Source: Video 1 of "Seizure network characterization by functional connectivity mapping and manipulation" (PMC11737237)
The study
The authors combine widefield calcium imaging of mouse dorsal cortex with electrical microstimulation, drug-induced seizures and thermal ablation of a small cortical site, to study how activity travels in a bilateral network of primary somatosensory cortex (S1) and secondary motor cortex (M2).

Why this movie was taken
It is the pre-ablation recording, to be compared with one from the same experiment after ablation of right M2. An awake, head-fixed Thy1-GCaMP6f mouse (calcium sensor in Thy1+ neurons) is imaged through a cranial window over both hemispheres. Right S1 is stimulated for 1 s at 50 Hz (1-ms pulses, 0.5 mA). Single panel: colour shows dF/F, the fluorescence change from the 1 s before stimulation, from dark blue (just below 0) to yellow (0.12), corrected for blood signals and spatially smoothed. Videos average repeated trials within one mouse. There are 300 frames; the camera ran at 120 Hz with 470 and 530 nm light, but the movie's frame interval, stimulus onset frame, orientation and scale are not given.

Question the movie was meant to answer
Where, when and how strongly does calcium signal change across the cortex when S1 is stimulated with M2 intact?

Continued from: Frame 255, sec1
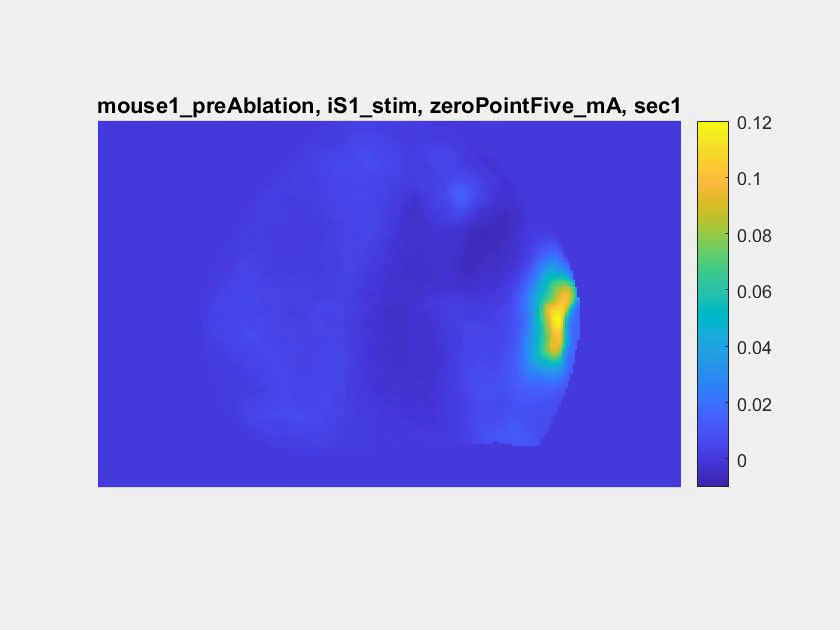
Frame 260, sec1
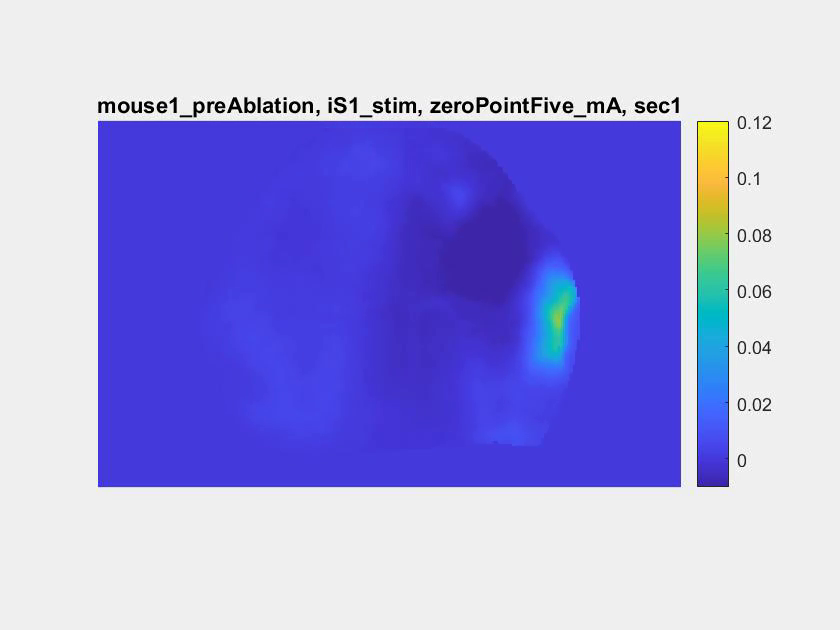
Right S1 keeps clearing its calcium load while the cortex between it and right M2 sinks clearly below baseline. S1's core falls steadily from near 0.12 to about 0.08, halving in a little over 0.1 s at 60 frames per second, without moving or re-firing, as expected for GCaMP6f once drive has ended. Right M2 drops to about 0.005 or less, visible only because its surroundings are lower still, and no left-hemisphere site stands out.

The decrease, probably over motor cortex, deepens in almost every frame and widens until its centre reaches the bottom of the scale, near -0.01, so its true depth is hidden. It now covers about twice the area of the deepest resting dip, and its position beside S1 ties it to stimulation. Local interneurons, or loss of excitatory input after intense drive, could be holding firing below baseline. A blood-volume increase that the correction misses remains at least as plausible: it could have begun during the train and be unmasked as calcium falls. In mouse visual cortex, calcium depression after a 10-s train appeared about 5 s after the pulses stopped and was clearest where activation had been (PMC11002944); this one is faster and lies beside the focus. Either cause could also pull down neighbouring S1 and M2, so their fading may not report calcium clearance alone.

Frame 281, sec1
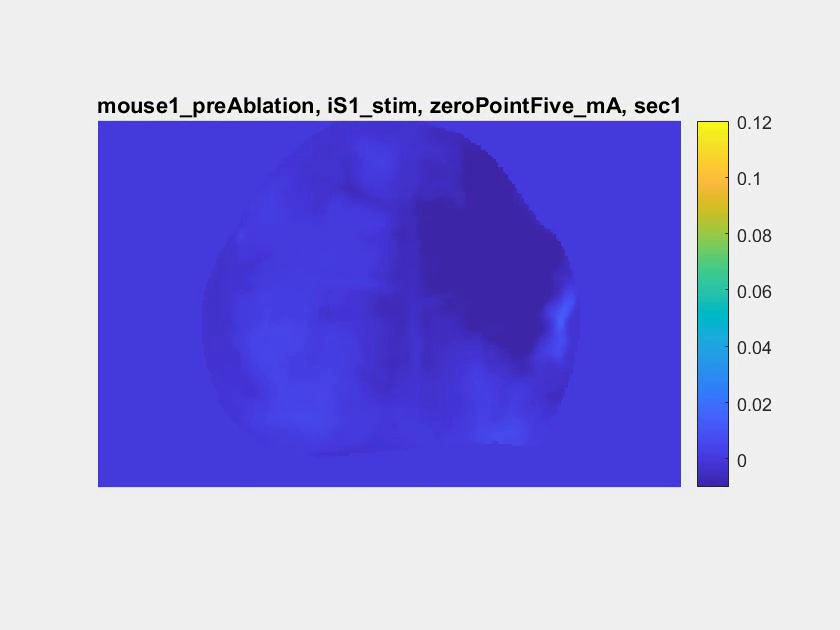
Right S1's calcium load is nearly cleared, while the below-baseline zone spreads over much of the right frontal and motor cortex. S1's core falls from about 0.08 to just over 0.01, fastest at first and then more slowly, as expected for calcium extrusion and GCaMP6f unbinding without new drive. Right M2 loses its peak early, then slips below zero.

The decrease doesn't grow steadily: the clipped zone first shrinks by about half and shifts laterally while right posterior cortex rises slightly, then it expands to about half of the right hemisphere within roughly 0.2 s, from near the midline to the medial border of S1. Clipping hides its depth, and part of this spread may be deepening of a smooth trough. Neurons across this territory could be suppressed by inhibition or lost excitation. However, it extends well beyond the M2 peak, and thin vessel-like lines emerge near the midline, so I now lean toward an uncorrected blood-volume rise contributing strongly. The left hemisphere stays near its baseline, arguing against a global arousal change.

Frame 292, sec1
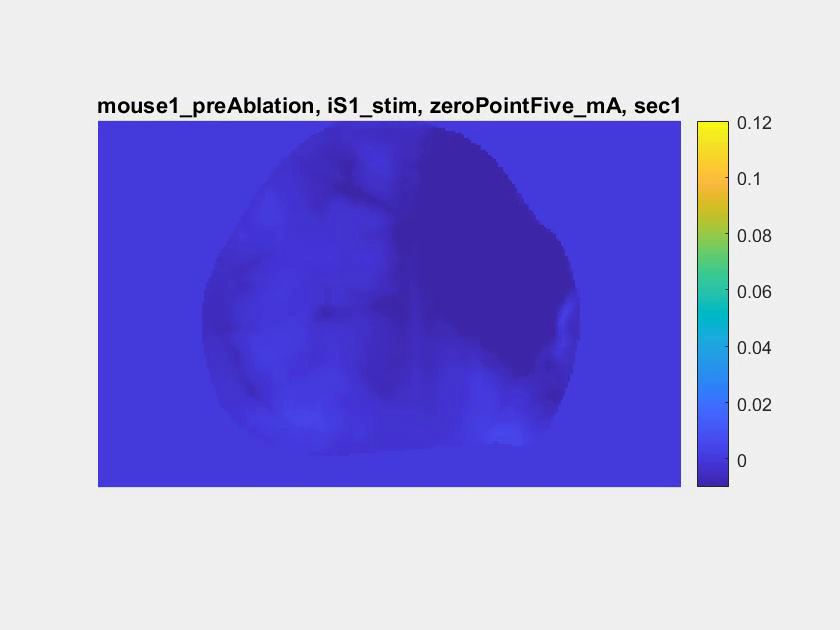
Right S1 has almost finished clearing its evoked calcium, while the below-baseline zone takes over nearly all of the right frontal cortex. The last S1 strip at the window margin fades from about 0.01 to around zero, with no rebound. The zone holds briefly, then steps forward to the frontal edge and later reaches the midline, covering the probable right M2 site. Its posterior border barely moves, so posterior cortex stays closer to zero.

Sensorimotor neurons linked to S1 could be firing below baseline after intense drive, which might explain the relatively spared posterior cortex, but a regional blood-volume increase could have the same border. Thin dark lines also sharpen in left frontal and medial cortex, one branching and one transverse. They look more like vessels than cortical areas, strengthening the case for residual blood signal, although slight brain movement could contribute.

The left hemisphere starts to sink as well. Over these frames it moves from its baseline to roughly 0.003 below, with deeper dips medially and at the left M2 region. The decrease is still much stronger on the right, but it is no longer purely one-sided.

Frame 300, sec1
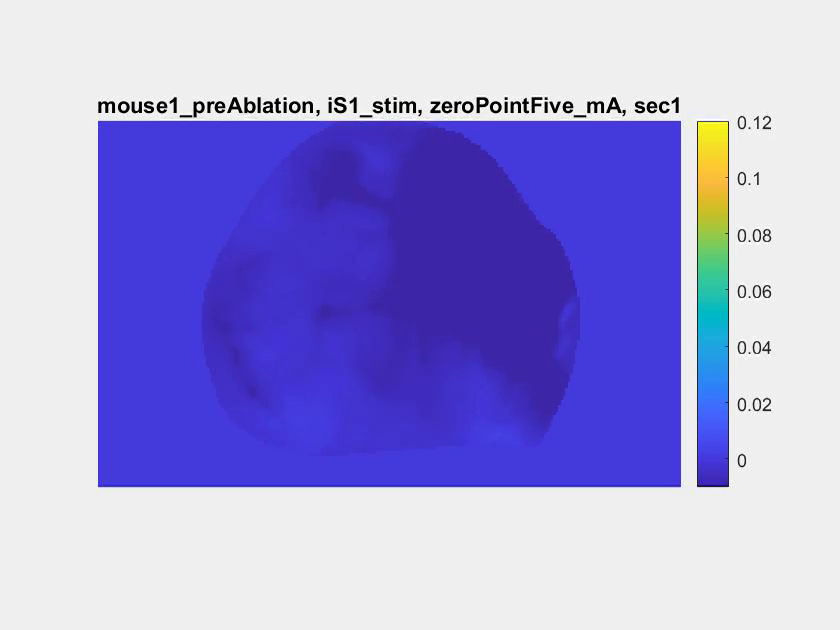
The cortex ends the movie still sinking below baseline on both sides, most deeply on the right, with no recovery, while S1's evoked calcium is essentially gone. The clipped zone on the right fills in medially until it reaches the midline along most of its length. It also pushes backward, mainly beside the midline and along the lateral margin, so the posterior border I called nearly fixed does move.

The left hemisphere sinks with it, to about 0.0045 below its baseline, and roughly a quarter of it comes close to the scale floor. Left frontal cortex shows the clearest dip, growing from around the line-like features into a patch near left M2. The sharp edge at the midline is therefore partly where the display clips, not a limit to the decrease.

Reduced firing after strong drive could contribute, and callosally linked suppression might reach left M2. But spread to both hemispheres, well beyond the S1 and M2 peaks and nearly a second after the train probably ended, suits a slow blood-volume rise better, and growth around vessel-like lines points the same way. A shared arousal change could add to the bilateral part.

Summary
Right S1 drives a distributed sensorimotor network in this trial-averaged recording from one mouse. The printed clock stays at "sec1", but the frame rate can be inferred as about 60 per second: a stretch near frames 101-160 averages to the same value everywhere, as the 1-s baseline should, and the evoked drive lasts about 60 frames for a 1-s train. Cortex first fluctuates within about 0.01 dF/F, partly at 11-12 Hz, probably heartbeat. Near frame 184, right S1 rises steeply, probably as current fires local cells and axons, and M2 follows on both sides, consistent with long-range and callosal axons. M2 peaks grow in place, favouring fixed pathways over a creeping wave. The network peaks near frames 206-211, about 0.4 s in, then weakens during the probable train, and falls faster from about frame 249, just after the pulses should stop. From about frame 255, right motor cortex sinks below baseline; by the end most of the right hemisphere, and more weakly the left, is below it. Suppressed firing or uncorrected blood volume could cause this. No self-sustaining wave appears.

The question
The movie answers "where" clearly, and relative strength mostly. Calcium signal rises most in right S1 (above 0.12, so clipped), then right M2 (about 0.07), left M2 (0.05) and left S1 (0.025). "When" is partly answered: S1 leads, and after it right M2 reaches half its peak first, left M2 about 0.04 s later and left S1 about 0.055 s later. Slow GCaMP6f and different input strengths make these lags weak evidence for a synaptic route. No stimulus marker is shown, so train timing is inferred. In the companion recording, after right M2 ablation, left M2 reaches only about 0.025, roughly level with left S1. That suits a right M2 contribution, but its S1 focus sits elsewhere and saturates a smaller area, so the drive is not matched.

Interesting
1. *Late decrease, strongest on the right (frames 255-300).* Post-stimulus inhibition or lost excitation could contribute, but its spread to both hemispheres with vessel-like lines makes me favour blood volume absorbing light (moderate confidence). The companion recording instead ends with a broad rise marked by similar lines, so late signal here is not dependably neural. Test: examine 530 nm reflectance, repeat in mice expressing an activity-independent GFP, and record spikes in right motor cortex.

2. *Left M2 outweighs left S1.* Activity may cross mainly between M2 areas, in line with the sparse contralateral somatosensory axon traced from barrel cortex, though labelling there may have been incomplete (PMC5938399). I am fairly sure of the difference, unsure of the route; direct S1 projections or antidromic spikes could contribute. Test: reversibly silence right M2 or callosal terminals during stimulation, with electrophysiology for latency.

3. *Decline before the pulses should end (frames 213-245).* M2 and left S1 weaken together well before the steep drop, so the network may adapt through depression or inhibition. Confidence is moderate, because train timing is inferred and growing blood volume could lower the signal too. Test: mark pulse times, vary train length and record spikes in both areas.

